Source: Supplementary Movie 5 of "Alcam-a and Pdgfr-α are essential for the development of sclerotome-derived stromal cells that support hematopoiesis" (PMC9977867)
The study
The authors film live zebrafish embryos to follow stromal cell progenitors (SCPs), which arise in ventral clusters of the tail somites and contribute to a blood-forming niche, the caudal hematopoietic tissue. They test the role of the cell adhesion molecule Alcama in these cells.

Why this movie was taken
It is one of a set comparing cells that express full-length or altered Alcama. Tg(cspg4:Gal4; UAS:RFP) embryos were injected with UAS:alcama-ΔPDZ-eGFP. This Alcama has three amino acid changes in its short cytoplasmic tail, predicted to stop binding of PDZ domain proteins. Expression is mosaic: green (eGFP fused to the altered Alcama) marks cells expressing it, while red-only cells (RFP) are neighbours without it. Left panel: RFP and GFP overlay; right panel: GFP only, in grey. Confocal imaging from 25 hours post-fertilization, every 6 min for about 7 h; printed clock 00:00:00 to 07:12:00. Scale bar 10 µm. Orientation is not stated for this movie.

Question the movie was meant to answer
How do the shape, protrusions, cell contacts and position of a cell expressing this altered Alcama behave over time?

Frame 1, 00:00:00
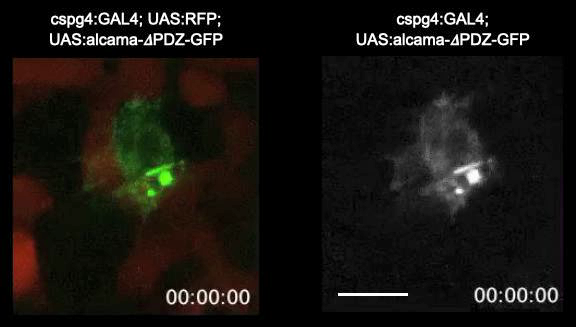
Stromal cell progenitors in the zebrafish tail start as compact clusters at the ventral edge of the somites, then leave, extend protrusions and help build the caudal hematopoietic niche. To do this they must hold on to neighbours while reshaping their actin cortex. Alcama is a transmembrane adhesion molecule of the immunoglobulin family. Related ALCAM proteins bind one another between cells, and their short cytoplasmic tails can connect to the cortex through adaptors. The altered Alcama here keeps its extracellular part but should lose PDZ partners, so the movie probes what that link contributes. Endogenous Alcama is presumably still present, so any effect would come on top of it.

At the start, the expressing cell, or possibly two touching cells, is compact, about 15–20 µm long, with only short, spiky protrusions at its ends. The fusion protein faintly outlines the surface around a darker oval, probably the nucleus, so at least some seems to reach the membrane. It is far more concentrated at one end, as a straight bar and two round spots. The bar may be a cell contact gathering Alcama; the spots could be vesicles or overexpression aggregates. An RFP-positive cell body lies against its flank, but faint GFP there leaves the boundary uncertain. One frame cannot show whether the cell is moving.

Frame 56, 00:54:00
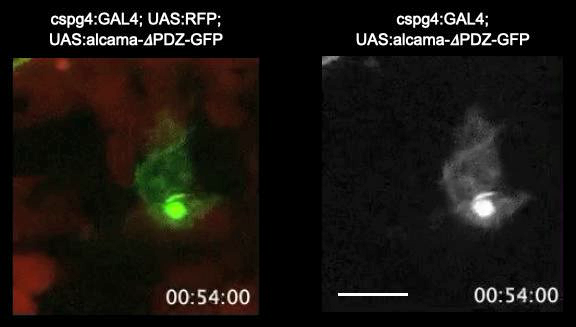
The expressing cell keeps remodelling its edge but makes little clear headway. In the first 20–25 minutes it withdraws the faint GFP-positive extension along its RFP-positive neighbour and rounds up. From about 00:30 a thin GFP line runs along its opposite end, and by 54 minutes a broad, dimly GFP-positive knob stands beyond that line. The knob also carries RFP, which the cell body largely lacks, so it is either a projection overlying RFP-positive tissue or a neighbour with weak GFP, and the line may mark a contact. A short, tapered projection beside the Alcama-rich end shows more plainly that the cortex can still drive protrusion. The Alcama-rich end shifts about 5 µm, but RFP-positive cells shift roughly 1.5–4.5 µm the same way, so much of this is probably tissue growth or drift.

The altered Alcama becomes more concentrated: the smaller spot joins or disappears beside the larger one by about 24 minutes, as the larger grows by about half. This could be vesicle fusion or aggregate coalescence. The bar persists for most of the interval, then looks shorter and curves over the spot. Faint GFP on both sides favours a contact between two expressing cells, though the faint side also overlaps RFP and a membrane fold remains possible.

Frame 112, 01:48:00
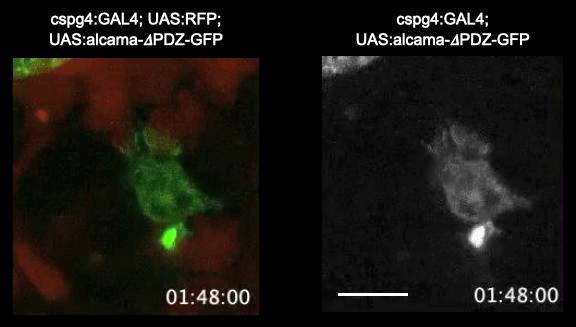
The Alcama-rich end is coming apart from the main cell body. Until about 01:18 the bar still lies between that body and a faint lobe holding the bright spot, which supports a contact; the lobe also overlaps RFP, at the end of an RFP-positive cell. From about 01:24 the bar breaks into short pieces, and by 01:48 most of the faint lobe is gone, leaving an angular bright remnant on a thin strand beside that RFP-positive cell. The remnant shifts about 4 µm while RFP-positive tissue at the other end drifts only about 1 µm, so shared drift does not explain its movement. A second expressing cell may be shrinking or leaving the focal plane, the RFP-positive cell may be drawing membrane away, or one cell may be withdrawing from a tail that retains aggregated Alcama. Death of a second cell is possible but not shown.

Meanwhile the body's opposite end cups the RFP-positive knob. GFP outlines the knob by 01:12–01:24, and from about 01:30 brighter bands line its near edge between short fingers. Altered Alcama may therefore be gathering at a second contact, though steep or folded membrane could look similar. A tapered protrusion also extends from the flank, so protrusive machinery works at several sites, probably without one dominant leading edge.

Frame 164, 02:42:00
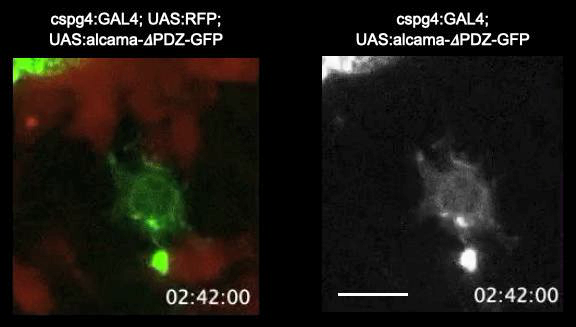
The expressing cell abandons its spread shape, rounds up, then spreads again within about half an hour. Up to 02:12 it stretches, with long fingers reaching toward RFP-positive tissue and a curved Alcama band lining an RFP-positive edge until about 02:06. By 02:24 it has lost that band, pulled in nearly all the fingers and collapsed onto its nuclear end beside the remnant, as a sphere about 8 µm across trailing a thin process like a retraction fibre. At 02:30 it is oval, with a round outline overlying a lower lobe; by 02:42 it is flattening, its centre has moved back 2–3 µm away from the remnant, and a curved band is forming again against RFP-positive tissue.

This sequence suggests mitosis, in which cortical tension rises and adhesions loosen, and the nuclear outline is indistinct at 02:24. However, a round outline is back by 02:30, no chromosomes are labelled and two daughters are not clearly resolved, so overlapping daughters or a contractile collapse and recovery both remain possible.

Altered Alcama also gathers briefly beside the collapsing process, then as patches on the side facing the remnant. These could mark a new contact or recycled membrane. The remnant stays attached through the rounding and is still tethered by a strand, so the separation noted earlier was incomplete.

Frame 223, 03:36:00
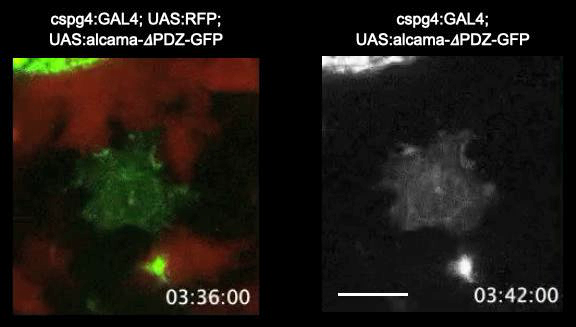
The expressing cell completes its recovery by flattening into a broad, many-pointed sheet, growing from roughly 10 to 16 µm across as its GFP outline dims, probably because membrane Alcama is spread more thinly. It pushes out short lobes on nearly every side, without a dominant leading edge, and shows little directed travel. It stays one continuous body with no separate daughters, which weakens, but does not exclude, the mitosis reading.

Altered Alcama still concentrates locally. The curved band seen at 02:42 is joined by a second by about 03:00, both along concave edges facing RFP-positive tissue. They are clearest around 03:06–03:18 and are still present, about twice as bright as the cell body, at 03:36. One borders an RFP-positive projection, so it may mark a contact re-formed after the rounding; folded or tensed membrane between protrusions could look similar. If these are contacts, PDZ binding appears dispensable for such clustering, unless endogenous Alcama helps.

The visible strand to the bright remnant is lost by about 03:12, and the patches facing it fade by 03:36. A spot appears within the cell by 03:24, perhaps endocytosed Alcama. The remnant stays behind at the end of an RFP-positive cell, now angular.

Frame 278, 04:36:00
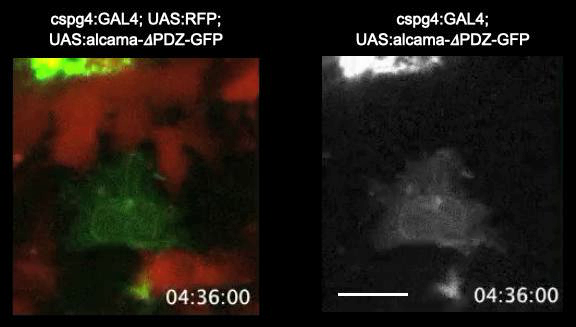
The expressing cell stays spread and settles into a broad, roughly triangular form. Its base widens to about 20 µm with pointed corners, while short protrusions keep changing at the other end. It shifts about 3–4 µm while RFP-positive neighbours shift about 2–3 µm the same way, so it shows no clear migration among them.

GFP increasingly outlines a single body, probably the nucleus ringed by ER carrying newly made fusion protein, and indented near 04:18. One nucleus further weakens the mitosis reading, although a sister could lie out of focus. The internal GFP broadens into a focus beside the nucleus, lying in that indentation, more like a Golgi or recycling compartment than a passing endocytic vesicle.

The edge bands shrink to patches by about 04:06 and are gone by 04:18; around 04:30–04:36 a short streak appears beside the same RFP-positive projection. Local Alcama accumulation thus lasts more than an hour, yet is reversible while the cell remains spread.

The remnant, lying against the end of an RFP-positive cell, dims from about 04:06 while the distant bright GFP persists, suggesting breakdown, uptake by that neighbour or loss of focus rather than uniform bleaching.

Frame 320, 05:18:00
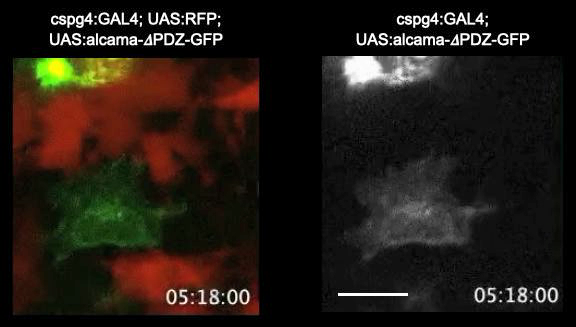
The expressing cell stays spread and appears to brace itself between pointed corners. Its base straightens into a smooth, slightly concave edge, increasingly outlined by altered Alcama from about 04:42, as expected if contractile actin pulls inward between anchored corners, though neither actin nor adhesions are labelled. This edge mostly faces an RFP-negative gap, so its GFP need not mark contact with an SCP: steeply angled membrane or an unlabelled neighbour could explain it. That also makes the earlier edge bands weaker evidence for contacts.

Protrusion continues without a settled front. The end facing RFP-positive cells narrows to a pointed tip until about 04:54, then broadens into a ragged edge. A thin process extends from a basal corner by about 05:12 and shortens by 05:18, when another reaches about 4 µm from the flank. The cell shifts only 1–3 µm, much like the RFP-positive cells beyond its ragged end.

The streak beside the RFP-positive projection disappears early. The remnant drops to a haze by 04:42 and is nearly gone by 05:18; such an abrupt drop favours dispersal or leaving focus over gradual breakdown.

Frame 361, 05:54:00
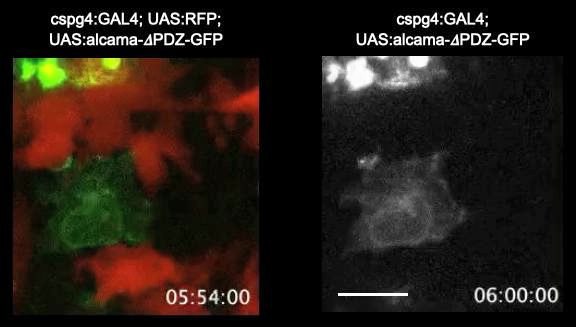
The expressing cell rebuilds a local Alcama accumulation where it meets an RFP-positive neighbour. A small bar appears at the tip of a faint lobe by 05:36, brightens and follows that neighbour's edge through 05:54. Having lasted at least 18 minutes, it revives the case for adhesive contacts that gather Alcama without PDZ binding, perhaps helped by endogenous Alcama, though folded membrane remains possible. Proximity alone is not enough: another RFP-positive cell extends about 4 µm along the base, roughly 2 µm beyond shared drift, yet the basal GFP line does not strengthen above it.

The base also loses its taut, concave shape, and the probable nucleus changes from a flattened oval to a rounder one, consistent with reduced contractile squeezing. The flank process becomes beaded and withdraws to a knob. The perinuclear GFP cap persists, supporting a Golgi or recycling compartment. The cell otherwise moves to within 1–2 µm of its neighbours' drift, without clear migration.

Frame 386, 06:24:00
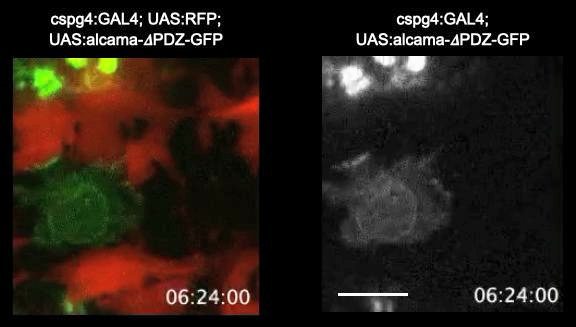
The expressing cell maintains and reshapes its Alcama accumulation against the RFP-positive neighbour. The spotty cluster consolidates by about 06:18 into a smooth band that narrows and lengthens from about 2–3 to 4–5 µm along that neighbour's edge by 06:24. Nearly 50 minutes of persistence, and growth along the interface, strengthen the contact reading and suggest that clustering does not need the PDZ link, with endogenous Alcama still a possible helper. Only dim GFP joins the band to the cell body, so the contact may sit on a thin process.

The nuclear outline enlarges from an oval to a near-circle about 8–9 µm across, while the base softens from a flat edge to a rounded one. The perinuclear GFP sharpens into a streaked focus near 06:12, then disperses. Relaxed squeezing, Golgi reorganisation or preparation for division could contribute, but a change of focal level is also plausible, since the surrounding RFP pattern changes abruptly by 06:24.

The cell shifts about 2 µm, largely with its neighbours, and still shows no net migration.

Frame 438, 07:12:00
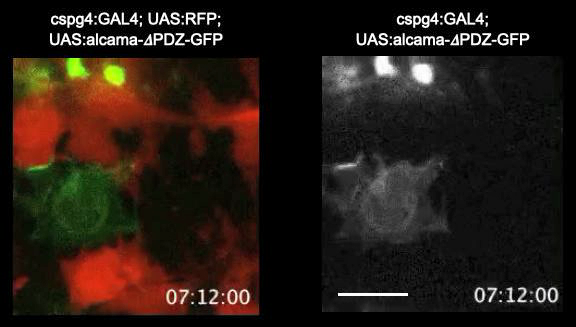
The expressing cell keeps its contact-like Alcama accumulation while remodelling almost everything around it. The band tilts and shortens to about 3 µm by 06:42, bends around the RFP-positive neighbour's corner near 07:00, then straightens into a thin, bright line about 4 µm long by 07:12. Having persisted for about 95 minutes and followed that neighbour's outline, it is probably a dynamic adhesive contact that does not require the PDZ link, though endogenous Alcama may help.

The rounded outline becomes spiky from 06:30, and by 07:12 the gap-facing side is concave between two pointed corners, so the apparent relaxation was temporary or partly focal. A perinuclear focus re-forms, clearest at 06:48, below a thin process reaching toward RFP-positive cells. The nuclear outline is waisted at 06:54–07:00 with the focus in the notch, as if a Golgi-like compartment indents one nucleus; two overlapping nuclei are possible but not resolved.

The RFP-positive cell along the base compacts and draws in its long ends, whereas the expressing nucleus barely shifts. Over seven hours the cell moves roughly 11–12 µm across the field, but RFP-positive tissue beside it moves about as far, leaving only about 3–5 µm of relative shift. It protrudes actively without clear net migration, but one mosaic cell cannot show that altered Alcama causes this.

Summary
Stromal cell progenitors leave the somites and spread into the niche, balancing adhesion to neighbours against actin-driven reshaping. Alcama binds between cells, and its tail can connect to the cortex. The expressing cell starts compact, with altered Alcama concentrated in a bar and spots at one end, possibly a contact with a second expressing cell or an RFP-positive one (00:00). The bar breaks up by 01:48, leaving a bright remnant beside an RFP-positive cell; its visible tether is lost by about 03:12. At its other end the cell cups an RFP-positive knob, lined by Alcama bands from about 01:30 to 02:06. These vanish as the cell rounds up near 02:24, and similar bands form from 02:42 as it respreads, lasting until about 04:12. The cell becomes a broad triangle by 04:36, with one visible probable nucleus. Its edge tautens around 05:18, then loosens. From 05:36 Alcama gathers beside an RFP-positive neighbour and becomes a thin line by 07:12. The cell shifts about 11–12 µm across the field, but RFP-positive tissue beside it shifts about as far in a similar direction, leaving only about 3–5 µm of relative movement.

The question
The movie answers this partly. The cell changes shape repeatedly, from compact (00:00) to angular with fingers (01:48), rounded (02:24), broadly spread (04:36) and spiky (07:12). It makes and withdraws short protrusions on several sides, without a lasting leading edge. Contacts are less certain because neighbouring membranes are unlabelled: the first bar is lost, edge bands facing RFP-positive tissue last about 90 minutes after the rounding, and the later accumulation lasts about 95 minutes along an RFP-positive cell (05:54, 07:12). Position changes mostly with the tissue, so clear migration is not shown. PDZ binding seems dispensable for Alcama clustering, unless endogenous Alcama helps. One cell, without control or full-length Alcama in the same movie, cannot show what the mutation causes.

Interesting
First, the altered Alcama forms lines against neighbours with no clear GFP of their own, loses them during rounding and forms them again on respreading. It may bind those cells' endogenous Alcama without needing PDZ partners. The taut base, by contrast, is equally bright over an RFP-positive cell and over a gap. I am moderately confident of contacts and less so of the mechanism. Expressing it in alcama mutants, beside wild-type or mutant neighbours with labelled membranes, would test both.

Second, the cell collapses into a sphere and respreads within about half an hour. Failed division, division with a sister out of focus, or contractile collapse could explain this. In the full-length Alcama companion movie, a dividing cell splits visibly into two, with a bright GFP line between them within about half an hour; no such pair appears here, which weakens division. The later waisted nuclear outline (07:00) leaves two overlapping nuclei possible. I am confident of the rounding and unsure of its cause. Labelled histones and myosin, in deeper and faster stacks, would distinguish them.

Third, the expressing cell shows little RFP although the same Gal4 should drive both transgenes. Neighbours' RFP rises steadily through the movie while this cell stays dim, so slow RFP maturation alone is unlikely; UAS:RFP may be silenced, or competition may limit it. In the full-length companion movie the expressing cell carries clear RFP, so the fusion does not always exclude it. RFP-negative gaps could then hide SCPs. I am fairly confident of the weak signal but not its cause. Separate-channel quantification and an independent SCP marker would test this.

